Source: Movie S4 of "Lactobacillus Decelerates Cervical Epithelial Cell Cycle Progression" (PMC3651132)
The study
The authors add one of three Lactobacillus strains, originally isolated from healthy people, to ME-180 cells, an epithelial-like adenocarcinoma line from the human cervix. They use live-cell microscopy and other assays to test whether the bacteria influence the host cell cycle.

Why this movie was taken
It is one of a set of four, with ME-180 cells alone or with one of the three strains. Here the strain is L. crispatus (MV24-1a), isolated from a human vagina. The cells were grown to a non-confluent monolayer on poly-D-lysine-coated glass-bottom dishes and kept at 37°C in 5% CO2. This is a single-panel differential interference contrast (DIC) movie taken with a 20× objective; there is no fluorescent marker, and human cells and bacteria are seen by their shape and relief alone. One image every 10 min for 16 h; the clock at bottom right gives hours and minutes. No scale bar is shown.

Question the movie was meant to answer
How do the ME-180 cells grow and divide over 16 h with L. crispatus present, and where are the bacteria relative to the cells over that time?

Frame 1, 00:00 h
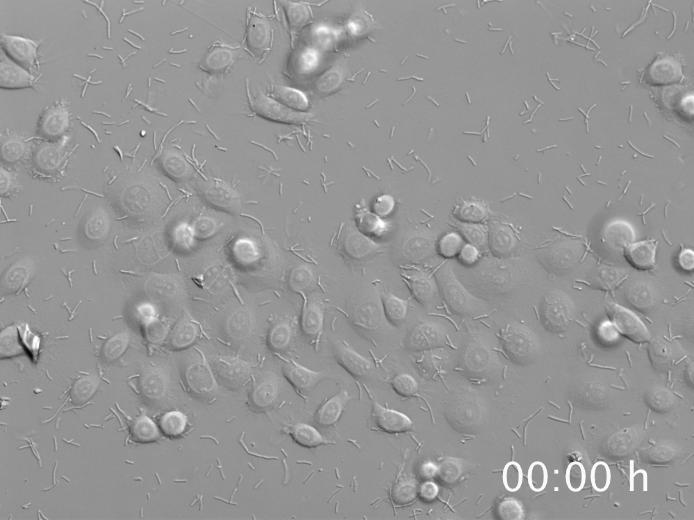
ME-180 cells, a tumour line from the cervical epithelium, share this dish with *Lactobacillus crispatus*, a non-motile rod common in the healthy vagina. The human cells spread on the substrate through adhesions, grow through interphase, then round up to divide and flatten again as two daughters. The bacteria ferment sugars to lactic acid and, in other work, attach to epithelial cells through surface proteins. The experiment asks whether these neighbours, by contact, acid or competition for nutrients, alter how often the human cells divide, and where the bacteria settle.

At the start most ME-180 cells are in interphase: they lie flat in a loose island, with oval nuclei and distinct nucleoli, and open substrate remains for growth. A minority are round and strongly refractile. Touching round pairs, such as the one at the island's lower left edge, could be new daughters, but single round cells may be mitotic, poorly attached or dying; one frame cannot separate these.

The bacteria are rods, singly, in short chains and in small clusters, scattered over bare substrate as well as along cell margins. Their negatively charged walls probably stick to the poly-D-lysine, so there is no clear overall preference for cells yet, although some cells already carry a fringe of rods.

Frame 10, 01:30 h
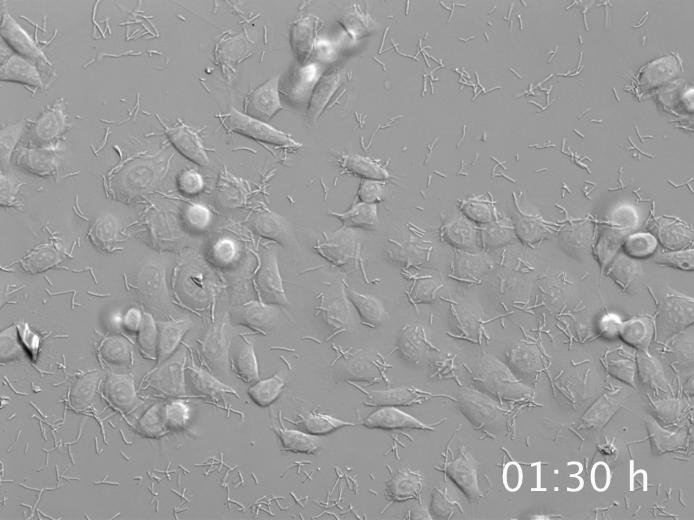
The ME-180 cells are spreading and moving, and they are picking up bacteria. Many interphase cells went from smooth ovals to angular or spindle shapes, and several left their neighbours, opening gaps in the island. They probably push out actin-driven lamellipodia while older adhesions let go.

The small round pair in the upper island flattened within 20 minutes, as daughters do when they rebuild adhesions after division. Next to the island's left-hand round cells, a flat cell gradually rounded up, and an angular cell at the right did the same late on; both could be entering mitosis or contracting. The round cell below the left-hand one stayed round for all 90 minutes, so it may be delayed in mitosis or poorly attached. In the lower left pair, one cell flattened while the other became a taut ball by 01:20 and grew knobbly at its edge by 01:30. That weakens my reading of them as new daughters; the knobs are probably cortical blebs.

Rods now fringe and overlie many more cells, while some gaps between cells are nearly bare. Moving cells probably sweep up rods that then adhere. More rods also lie on open substrate, through growth, settling or both.

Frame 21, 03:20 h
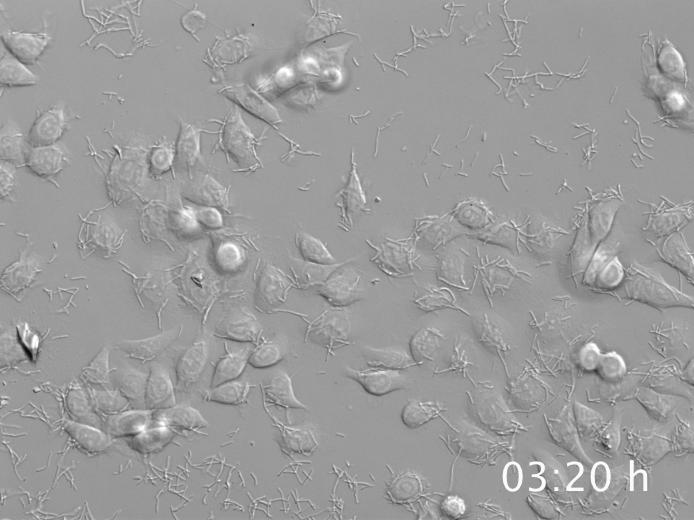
The ME-180 cells remain highly motile, but rounding is proving an unreliable sign of mitosis. The angular cell at the right still has one nucleus and has not cleaved. The lowest left-hand round cell has stayed round throughout; its upper neighbours also show no clear cleavage, and a cell now touching one arrived from alongside. An isolated cell above the island's centre balled up at 02:20, then re-spread by 02:40 into a thin spindle, more like cortical contraction than division.

Some rounding looks like injury. The ball in the lower left pair blebs heavily from 01:40 and shrinks to a refractile remnant between its neighbours by about 02:30, so it has probably died. Near the lower edge, a flat cell became a bright knobbly ball within 10 minutes, by 03:10, keeping a thin fibre; its blebs also suggest stress or death. At the very edge, a long-rounded cell becomes two stacked bodies at 02:40 and flattens, a possible cleavage cut off by the field.

*L. crispatus* rods now crowd onto many cells, while ground between cells is barer. Migrating cells probably sweep up rods. Rods on open substrate form longer, branched chains, through growth without separation, sticking together or both.

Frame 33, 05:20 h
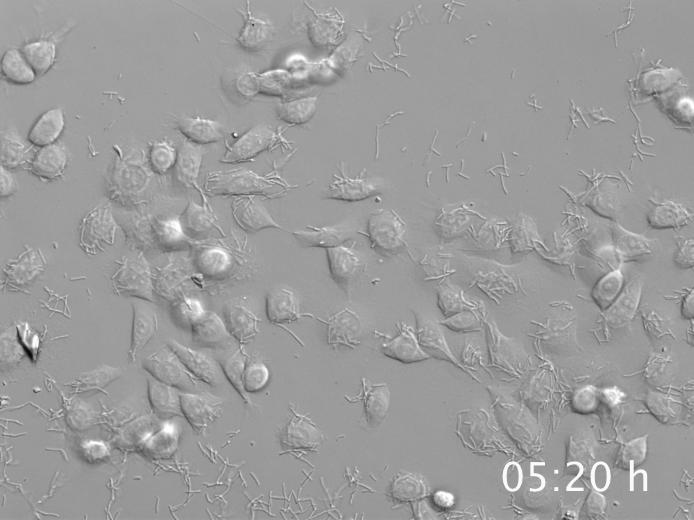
The ME-180 cells keep migrating, but the clearest event is a death. In the lower right round pair, one cell is smooth at 04:00 and by 04:10 has burst into blebs and small separate spheres around a shrunken body, as in apoptosis; its partner stays intact beside it. The knobbly round cell near the lower edge also shrinks to a compact bright body by 04:20, and at lower left a spread cell collapses into a small lumpy ball by 05:20. These few deaths have no visible cause.

I can identify no clear completed cleavage. A smooth cell in the left-hand group went from spindle to round, back to spindle and then to a refractile ball, so contraction and re-spreading explain much of the rounding. Just below the persistent round cells, another cell balled up between 04:40 and 05:00; it must cleave to prove mitosis.

*L. crispatus* stays on many cells and travels with them. On bare substrate it is less secure: the dense mesh of chains at upper left lifts away almost whole between 03:50 and 04:10, and an upper-central chain leaves in the same step, with no cell reaching them. They detached, so poly-D-lysine holds rods more loosely than I assumed. Chains persist along the lower edge.

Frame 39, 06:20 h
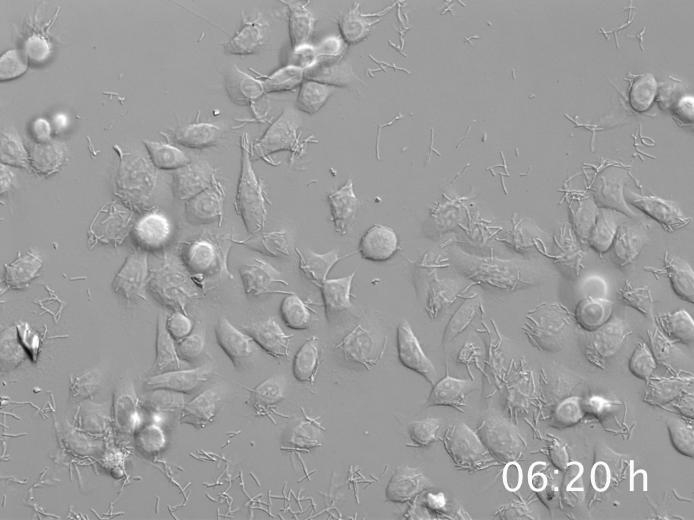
Division is now visible: two ME-180 cells complete cleavage despite nearby *L. crispatus*. The cell below the persistent round cells, which balled up before 05:00, was indeed mitotic. It pinches into two by 05:40, and one daughter is flattening by 06:20. A smooth cell in the far-left group goes from spindle to ball by 05:30 and splits by about 06:10, when an actomyosin ring has probably closed between the separated chromosomes.

Rounding still does not guarantee division. A smooth cell right of the first pair flattens, moves away, balls up around 06:00 and becomes oval without cleaving. The large round cell above the first pair, round since 05:40, and a central cell rounding at 06:20 are possible mitoses. At lower left, a round cell turns knobbly and granular, suggesting blebbing and perhaps death.

Rods still coat many interphase cells, while more chains have left the upper bare substrate.

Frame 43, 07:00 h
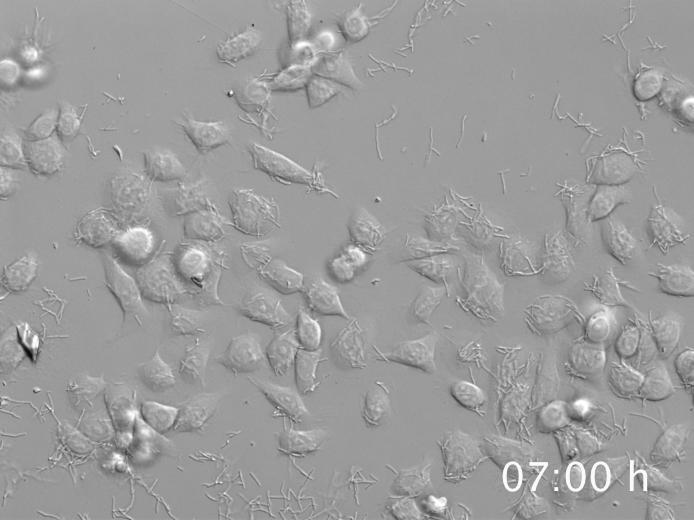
Division continues alongside *L. crispatus*. The central cell, only a possible mitosis at 06:20, stays a smooth ball until 06:50 and is pinched into two knobbly, still rounded lobes at 07:00. That abrupt step fits anaphase and fast ring closure within one 10-minute frame gap, probably with some cortical blebbing. A round cell in the upper left corner also appears as two balls at 07:00, a possible further cleavage.

Both earlier divisions yield daughters that re-spread. Those below the persistent round cells flatten by 06:40, separate and then show rods on or beside them, so a new daughter can carry bacteria and still rebuild its adhesions. The far-left daughters also flatten.

The large ball on the left is still uncleaved after 80 minutes and only turns teardrop-shaped, so delayed mitosis or poor attachment remain open. A cell near the centre rounds by 06:50 and is a spindle again by 07:00, more contraction without division.

Rods remain mostly cell-associated; one migrating spindle carries a bundle at one tip.

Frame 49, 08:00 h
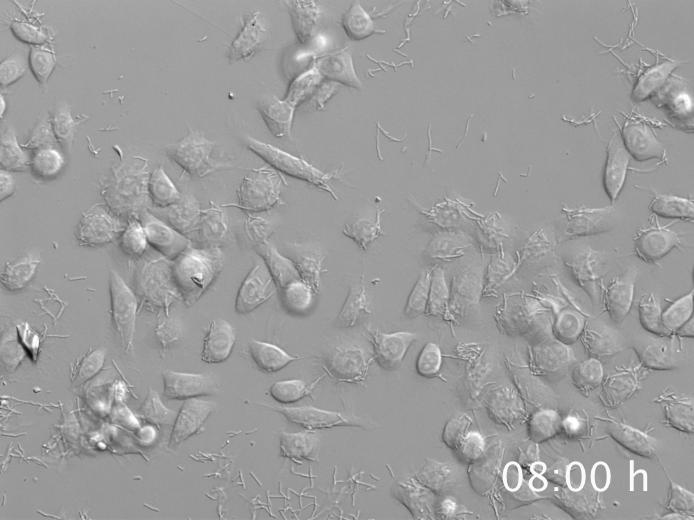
ME-180 division continues with *L. crispatus* present, and the large left-hand ball proves to be a slow mitosis. It turns lumpy at 07:10, splits into two by 07:20, and one daughter flattens while the other stays round at 08:00. It spent about 90 minutes round before cleavage; a late spindle checkpoint could explain that, but one cell cannot show that bacteria caused it. The central daughters and the upper-left pair also re-spread, supporting completed divisions there.

New candidates include a far-left cell, a central cell and one near the lower right, round since 07:40, without clear cleavage. Two rounded cells that meet near the centre at 07:40 came together by migration, so they are not daughters.

Death probably advances in the lower-left cluster, where more small refractile bodies and blebs appear. At lower right, the round cell stays uncleaved beside its bright, dead partner.

Rods remain on many migrating interphase cells. Long chains below the lower-left cluster blur at 07:40 and are gone by 07:50, as if lifting off the substrate into the medium, so bacteria move without cells as well as with them.

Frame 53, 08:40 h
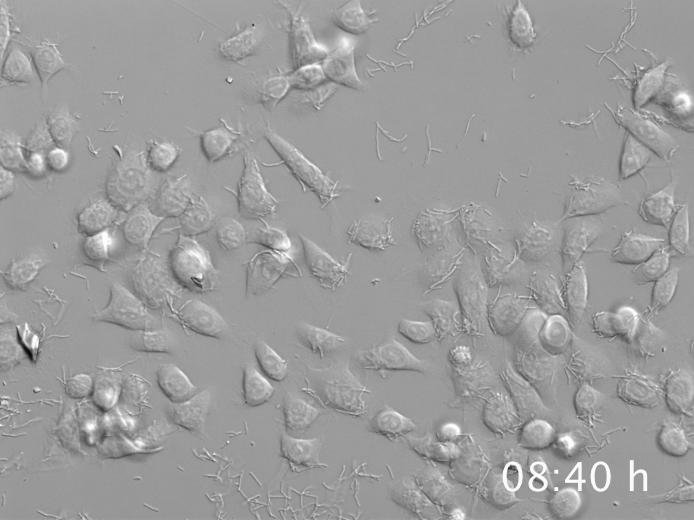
ME-180 division continues beside *L. crispatus*, with two cleavages. The far-left ball, a candidate at 08:00, cleaves between 08:20 and 08:30 into two small daughters still round at 08:40, before their adhesions have rebuilt. The lower-right candidate, round since 07:40, turns lumpy at 08:30 and is two bodies by 08:40, about an hour after rounding; the flat, rod-bearing cell touching them was already there. The central candidate loses its ball shape by 08:20 under overlapping neighbours, so it may have re-spread or cleaved out of sight. Two smooth cells below the centre come together by migration.

At the right, a spread cell balls up by 08:30 beside a rod-bearing neighbour; a spindle lower down rounds by 08:40. Either could be entering mitosis or contracting.

A cell in the right-hand group lies snugly against a crescent-shaped neighbour. Its inner disc has a central nucleolus, so it is probably a nucleus in a domed, overlapped cell rather than a swallowed cell. Nearby, a rod-covered tip becomes a knobbly refractile body by 08:20.

Rods stay on migrating interphase cells, while chains on the upper bare substrate barely move.

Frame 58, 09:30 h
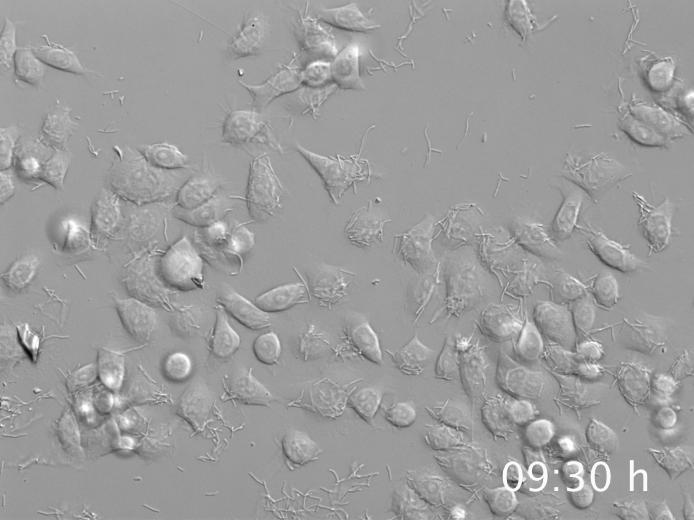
ME-180 cells keep dividing, now including one that visibly carries *L. crispatus* through division. The right-hand cell that balled up by 08:30 stays round through 09:10, becomes irregular at 09:20 and is two rounded lobes by 09:30, confirming mitosis. Rods cling to both probable daughters, so surface bacteria need not block cleavage. At the lower edge, a cell that was a tall ball by 08:30 becomes two balls at 09:10, about 40 minutes later. The small lower-right pair begins to flatten by 09:20.

One far-left daughter flattens while its sister stays round, so siblings rebuild adhesions at different speeds. New candidates are a smooth cell above the lower-left cluster, which rounds within the last 10 minutes, and two round cells at far right. The large ball near the lower right remains uncleaved beside its dead partner.

The cell nestled in its crescent neighbour turns from a disc into a teardrop from 09:10, which favours overlap or partial wrapping.

A rod-bearing spindle in the upper centre broadens into a triangle, and nearby V-shaped chains vanish as a rod projects from its edge. It probably collected them, supporting gathering by cell movement.

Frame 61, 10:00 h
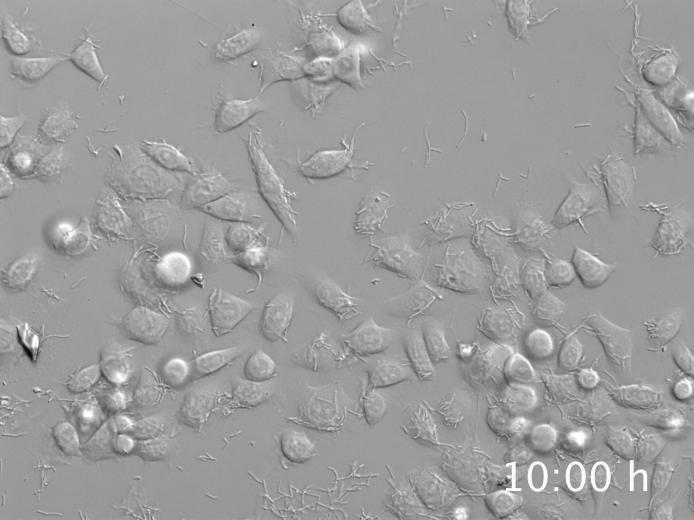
The ME-180 division at the right is complete, and the sisters recover unequally. By 09:40 they are separate balls; one becomes oval by 09:50 and flat by 10:00, rebuilding its adhesions, while the other stays round with a fringe of *L. crispatus*. The spread sister looks nearly bare, so bacteria may be shared unevenly at division. At far right, the two round cells become three refractile bodies by 09:40, so one may have cleaved.

A smooth neighbour near the new daughters goes from flat to ball between 09:50 and 10:00, a mitotic candidate. The large left-hand teardrop cell, one of those refractile since the start, becomes a ball by 09:50. The ball above the lower-left cluster remains uncleaved; the spindle now touching it migrated there. The large lower-right ball is the surviving partner of the cell that blebbed apart at 04:10. It has been rounded for most of the movie, far too long for a normal mitosis, so it is probably poorly attached or failing.

The upper-central triangular cell contracts to an oval with its chain still attached, and another rod-covered cell elongates, so adherent bacteria also withstand shape change.

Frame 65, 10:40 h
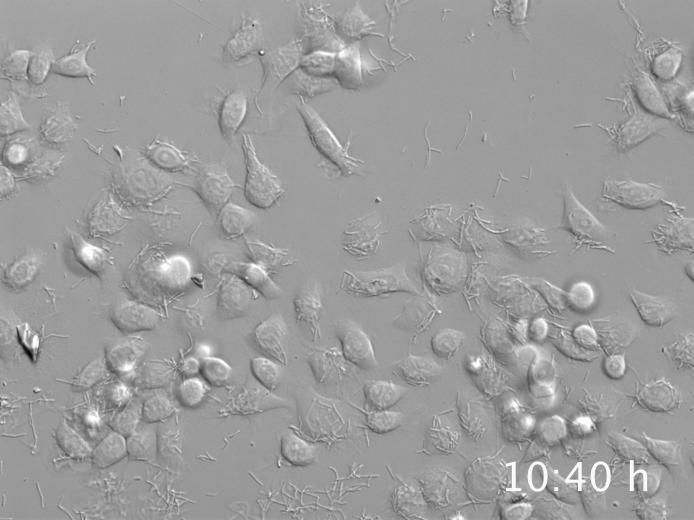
ME-180 cells keep dividing beside *L. crispatus*: the smooth right-hand cell that balled up by 10:00 is confirmed as mitotic. It stays round through 10:30, then appears as two small refractile lobes at 10:40, so it cleaves within about 50 minutes of rounding, much sooner than the slow left-hand mitosis. The ball above the lower-left cluster probably cleaves too, as smaller rounded bodies appear around 10:20, but crowding neighbours make the four bodies at 10:40 hard to assign. The sisters that cleaved at 09:30 move apart but stay joined by a thin strand.

A smooth triangular cell in the right-hand group is still flat at 10:10 and a tall ball by 10:20, a new mitotic candidate. The large left-hand and lower-right balls remain uncleaved. At far left, a spread neighbour slides over a ball, whose refractile body stays beneath it.

In the upper centre, the chain-bearing oval stretches into a migrating spindle with rods gathered at one end. Nearby chains on bare substrate hardly move, but at the lower left edge blurred clumps of rods come into focus on ground that was clear, so bacteria also settle from the medium without help from cells.

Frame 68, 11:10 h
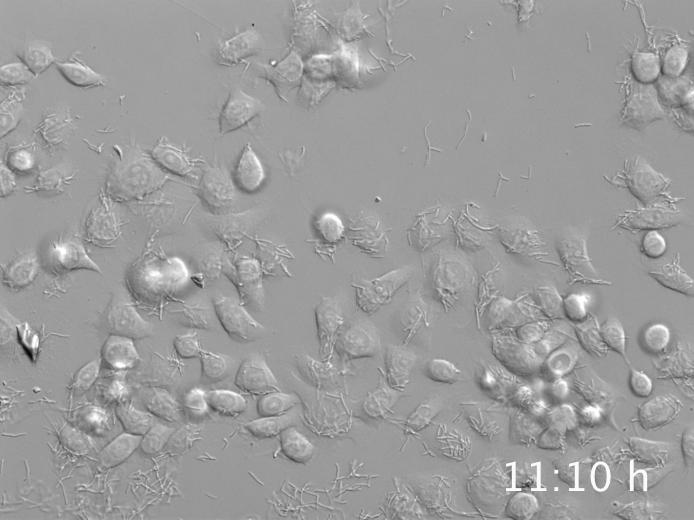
ME-180 division continues beside *L. crispatus*. The smooth right-hand cell that balled up at 10:20 stays round through 10:50, turns knobbly at 11:00 and is two-lobed at 11:10, probably cleaving with cortical blebbing after about 50 minutes. The two small lobes from the preceding right-hand division flatten by 11:00. Above the lower-left cluster, two adjoining bodies flatten together, supporting a completed cleavage there.

At the right, a thin thread joins two cells as they separate. They trace back to the sisters that cleaved at 09:30, so it is probably their intercellular bridge, still uncut about 100 minutes later, although a retraction fibre would look similar. A smooth oval cell beside them balls up by 11:10, a new mitotic candidate. The nestled cell now shows a complete oval rim, which could be its own margin around a large nucleus.

In the upper centre, the rod-carrying spindle pulls in its long tail and balls up with rods bunched against it; a patch of rods remains near its former path, so migrating cells may shed bacteria as well as gather them. More rods settle along the lower left edge.

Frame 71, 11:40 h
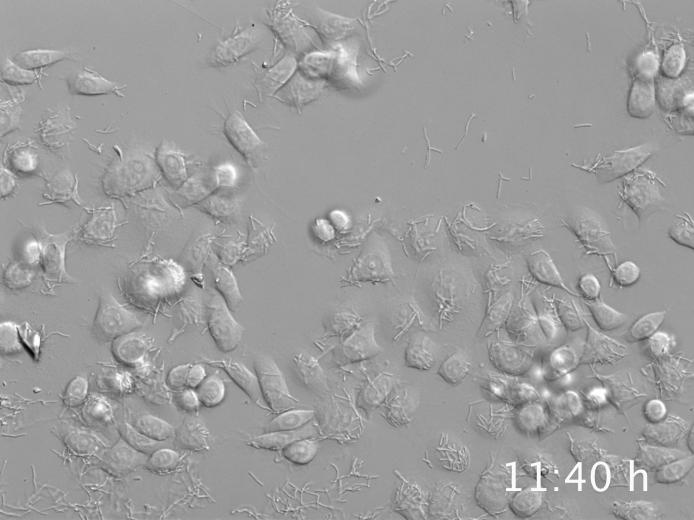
ME-180 cells keep dividing, and the cell that balled up near the centre with *L. crispatus* against it proves mitotic: it stays round through 11:30 and is two refractile lobes at 11:40, with rods still beside one. Contraction with attached bacteria was therefore mitotic rounding here. The right-hand two-lobed cell has cleaved; its progeny separate by 11:20, and one flattens by 11:40 while its sister stays round. A ball in the lower-left cluster becomes two stacked bodies by 11:20, a probable cleavage, although neighbours then crowd in.

The large left-hand ball, round since the movie began, never cleaves: its surface breaks into blebs at 11:20 and stays knobbly, so it is probably dying above its flat, rod-bearing neighbour.

At the lower edge of the right-hand group, a flat cell rounds by 11:20, and an upper-right cell does the same; both are candidates. The 11:10 candidate turns knobbly without clear cleavage. The thread between the 09:30 sisters is gone by 11:30, consistent with abscission or rupture, and the lower sister balls up. The nestled cell keeps its rim.

Rods still cover many interphase cells, while isolated chains on the upper bare substrate barely move.

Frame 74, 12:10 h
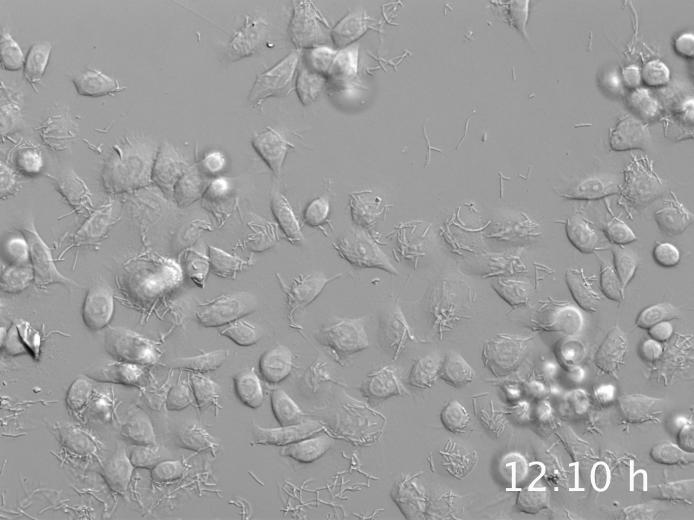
ME-180 cells keep dividing beside *L. crispatus*, and the knobbly 11:10 candidate at the right now proves mitotic. It becomes two refractile lobes by 12:00, about 50 minutes after rounding, so its blebs were probably cortical activity around cleavage. The smooth cell touching it balls up at 11:50 but is flat again by 12:00, a brief contraction only. At left, a ball splits into two between 11:40 and 11:50; a round cell at the lower edge of the right-hand group becomes two-lobed by 12:00, and an upper-right ball carrying rods divides between 12:00 and 12:10.

The central daughters separate and re-spread into an oval and a probable spindle by 12:10, with rods still on the oval. The four small bodies at lower left also flatten, supporting their earlier cleavages.

The long-rounded lower-right ball instead develops dark internal spaces by 11:50, like vacuoles, and has not cleaved; it is probably degenerating.

New candidates are a flat cell near the lower edge that balls up by 12:00 and a rod-bearing cell heaped above the nestled cell, whose rim persists. Rods stay on interphase cells, and upper chains on bare substrate hardly move.

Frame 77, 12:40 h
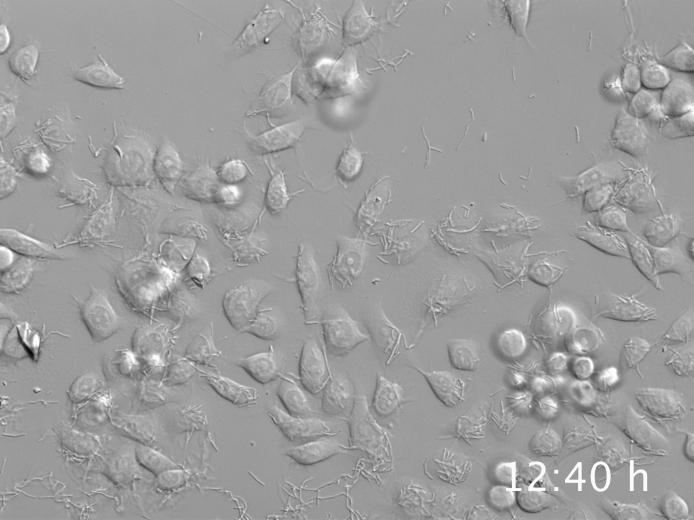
ME-180 cells are still dividing beside *L. crispatus*. The ball near the lower edge, a candidate at 12:10, is two round bodies by 12:40, so it probably cleaved about 40 minutes after rounding. In the upper-right group, a second round cell, lumpy at 12:10, is two small bodies by 12:20, a probable cleavage next to the one just before. At the right, the two small lobes flatten by 12:20, supporting their division. A broad, flat cell beside the right-hand refractile cluster becomes a tall ball by 12:20 and remains one through 12:40. Its persistence fits mitotic rounding, but it has not cleaved.

The paired round bodies at left stay rounded nearly an hour after cleavage, though the upper one begins to look oval, so daughters re-spread at very different speeds. In the refractile cluster, small round bodies persist with rods projecting from them, some perhaps slow daughters, others poorly attached or dying. The nestled cell keeps its rim.

A central daughter, tracked as the oval, migrates onto bare substrate, showing regained traction. Most rods stay on cells; a few isolated upper chains pivot or shift, suggesting loose tethering to the substrate.

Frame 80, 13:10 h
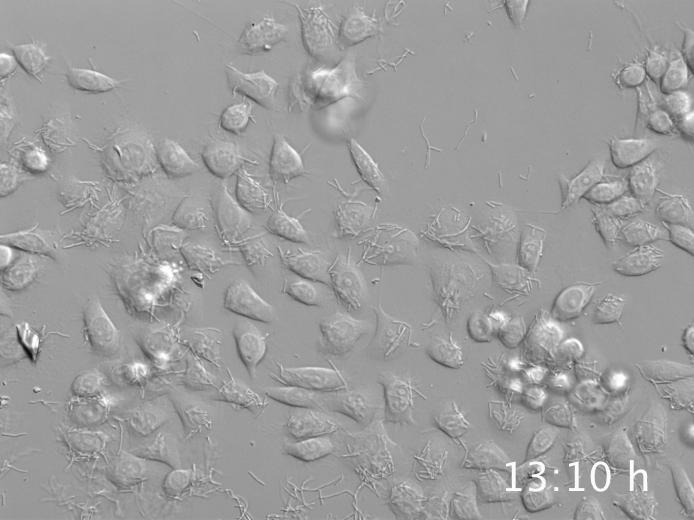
ME-180 cells keep dividing beside *L. crispatus*: the tall ball next to the right-hand refractile cluster, which rounded by 12:20, is two bright lobes by 12:50. It therefore cleaved about 30 minutes after rounding, as quickly as the fastest earlier divisions. A third body against the pair is a flat neighbour that migrated in, not another daughter. The pair at the lower edge flattens by 13:00, confirming that division, and the slow left-hand daughters finally separate, regain irregular outlines and carry rods, so they are recovering traction after more than an hour.

The apparently nestled cell leaves the cluster as one spread cell. Its inner disc is plainly a nucleus with a nucleolus, and no second cell comes out of it, so the snug fit was overlap, not engulfment.

In the cluster, rod-covered refractile bodies persist without re-spreading, consistent with poor attachment or death. Rods still travel on migrating cells, while isolated upper chains stay nearly fixed.

